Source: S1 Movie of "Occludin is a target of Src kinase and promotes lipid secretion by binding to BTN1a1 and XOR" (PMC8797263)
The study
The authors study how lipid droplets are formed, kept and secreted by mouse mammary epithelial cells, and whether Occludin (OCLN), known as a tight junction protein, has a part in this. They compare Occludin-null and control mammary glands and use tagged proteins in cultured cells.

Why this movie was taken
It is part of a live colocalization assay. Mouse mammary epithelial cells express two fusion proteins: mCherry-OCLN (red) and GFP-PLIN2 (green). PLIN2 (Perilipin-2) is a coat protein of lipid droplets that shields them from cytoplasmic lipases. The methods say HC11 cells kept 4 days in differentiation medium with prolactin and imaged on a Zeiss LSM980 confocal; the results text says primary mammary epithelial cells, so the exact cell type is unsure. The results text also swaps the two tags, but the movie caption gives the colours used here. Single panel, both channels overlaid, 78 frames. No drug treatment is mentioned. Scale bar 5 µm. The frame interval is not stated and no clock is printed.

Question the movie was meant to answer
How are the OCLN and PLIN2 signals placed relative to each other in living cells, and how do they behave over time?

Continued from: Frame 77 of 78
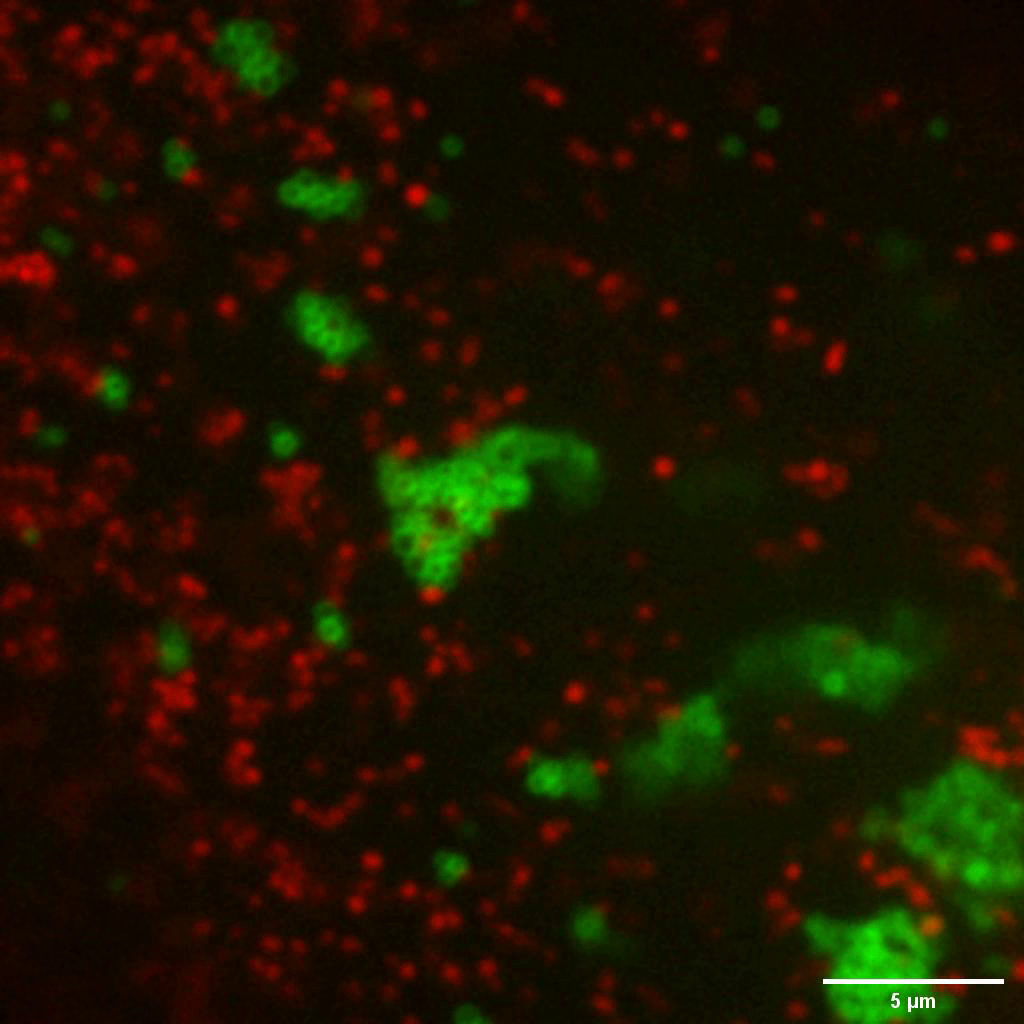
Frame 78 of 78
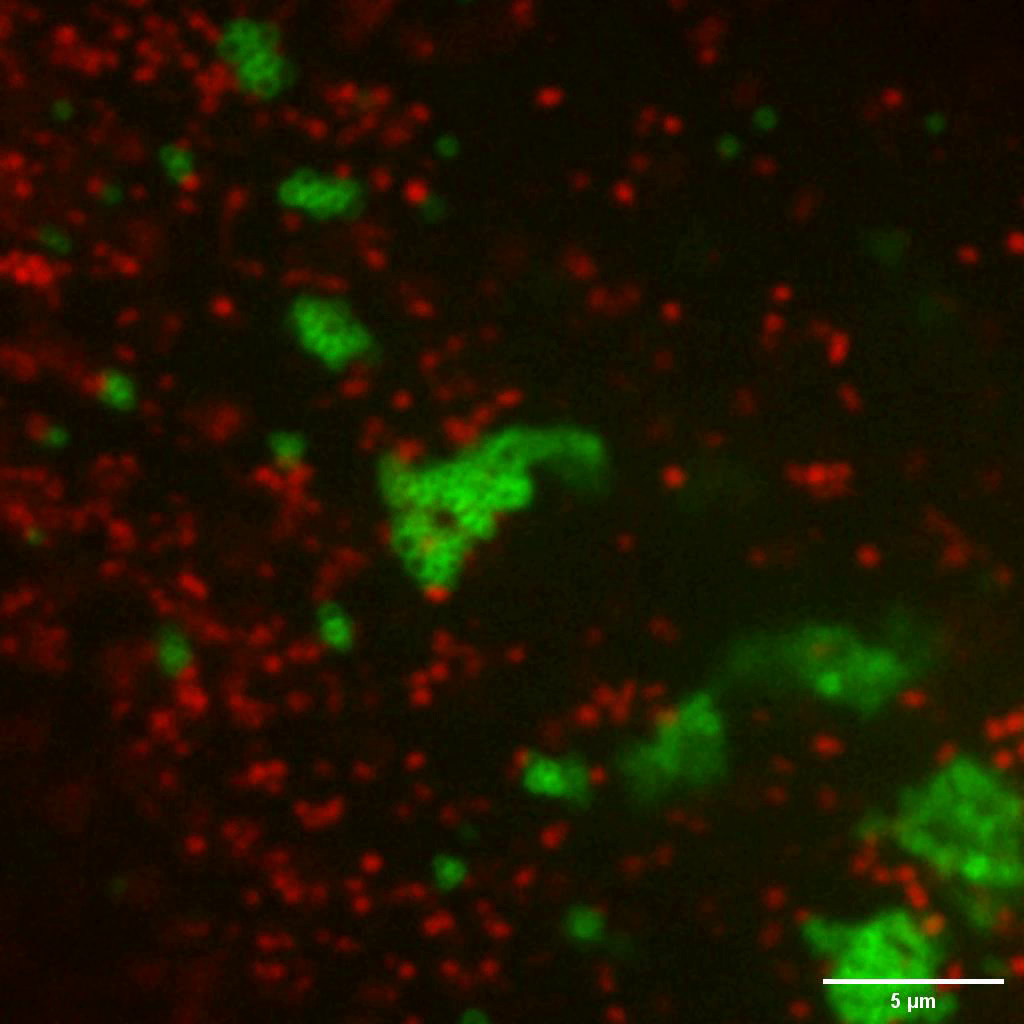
Occludin carriers remake a contact that had just broken. The small droplet left of the honeycomb, which had pulled clear of the mCherry-OCLN patch beneath it, moves only about 0.2 µm and now partly overlaps that patch at its lower edge. So small a step suggests that contact between close neighbours can come and go through local jostling, without directed delivery.

The sites where OCLN has recurred keep it: one punctum at the honeycomb's lower tip, spots at both ends of the elongated cluster and a patch on the round droplet's flank. The shoulder of the farther peripheral cluster still carries its spot, after some forty frames; over the last thirty, spot and shoulder have advanced together by about 0.6–0.7 µm, the best evidence here for attachment. These sites are exceptions, because across the movie puncta at droplet edges persist only slightly better than free ones.

To the end, PLIN2 coats the droplets and Occludin stays in discrete patches beside them. The movie supports repeated vesicle–droplet contact, but it cannot show whether membranes join or whether a little Occludin passes over.

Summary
Mammary epithelial cells store milk fat in PLIN2-coated droplets, while Occludin, a bilayer-spanning protein, probably travels on vesicles; in kidney epithelial cells it occurs on endosomal and secretory carriers (PMC4244031). No frame interval is given, so times are frame numbers. Throughout, GFP-PLIN2 outlines packed clusters of tiny droplets and single small ones, and mCherry-OCLN stays in separate puncta with no junctional line in this plane. By frame 6 the carriers had reshuffled while large clusters barely changed; around frame 17 some lined up, probably along a cytoskeletal track. Small droplets also moved, by up to about 1 µm and once that far in a single frame (27–28), making and losing contacts, often within a few frames. Most longer contacts proved impermanent: the punctum inside the central honeycomb vanished abruptly at frame 47, and OCLN changed position on the two-lobed cluster by frame 57. The clearest exception is a spot on the shoulder of the farther large peripheral cluster, present from about frame 36 to the end. Moving lipid could also remake contacts, as when the elongated cluster jumped at frame 61. The large clusters shifted and bent but stayed packed, without clear fusion. The system looks like mobile vesicles repeatedly and mostly reversibly meeting slower lipid stores.

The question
The movie answers it partly. OCLN and PLIN2 are mostly separate: only about 4% of OCLN puncta lie over strong PLIN2 signal, fewer than the 8% expected from random placement nearby, so packed droplets largely exclude the carriers. In the study's companion movies, the same kind of test puts roughly 40% of OCLN puncta over BTN1A1 and 33% over XOR, well above chance, so true shared carriers look different from this. Just outside droplet edges, puncta are only about a tenth more common than chance predicts, and they persist only slightly better than free puncta, so most contacts need no special binding. A few sites go beyond that: the farther peripheral cluster's spot moves with its shoulder by about 0.6–0.7 µm (frames 49–78), and the round droplet at the vesicle-rich side keeps OCLN on one flank from about frame 58, with a one-frame break at 73. These suggest docking or tethering, but vesicle replacement remains possible. No PLIN2 shell gains an Occludin ring. One overlaid plane cannot distinguish touching from stacking in depth, or exclude a little transfer, and the movie does not test whether Occludin matters for droplet formation, upkeep or secretion.

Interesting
1. OCLN stays or recurs at particular edges: the farther peripheral cluster's shoulder, the honeycomb's lower tip, the elongated cluster's ends and the round droplet's flank. These could be docking sites, perhaps at ER contacts or track ends; confidence is moderate for the peripheral shoulder and low for the rest. Fast volumetric imaging with ER and microtubule markers, with dwell times compared against randomised positions and another vesicle marker, would test this.

2. The clusters remain many tiny droplets. PLIN2, ER wrapping or too little of a fusion factor such as CIDEA could keep them apart; persistent packing is clear, its cause a guess. Depleting PLIN2 or expressing CIDEA while tracking droplet sizes would test it. In contrast, two droplets at the vesicle-rich side abut by frame 50 and form one oval by frame 57; a neutral-lipid dye and z-stacks would separate fusion from rotation.

3. Carriers are denser on one side, while large clusters lie mainly in sparser cytoplasm. This could reflect cell polarity, organelle exclusion or a cell boundary. The pattern is fairly clear, the cause uncertain; Golgi, endosome and plasma-membrane markers, with nocodazole, would help.

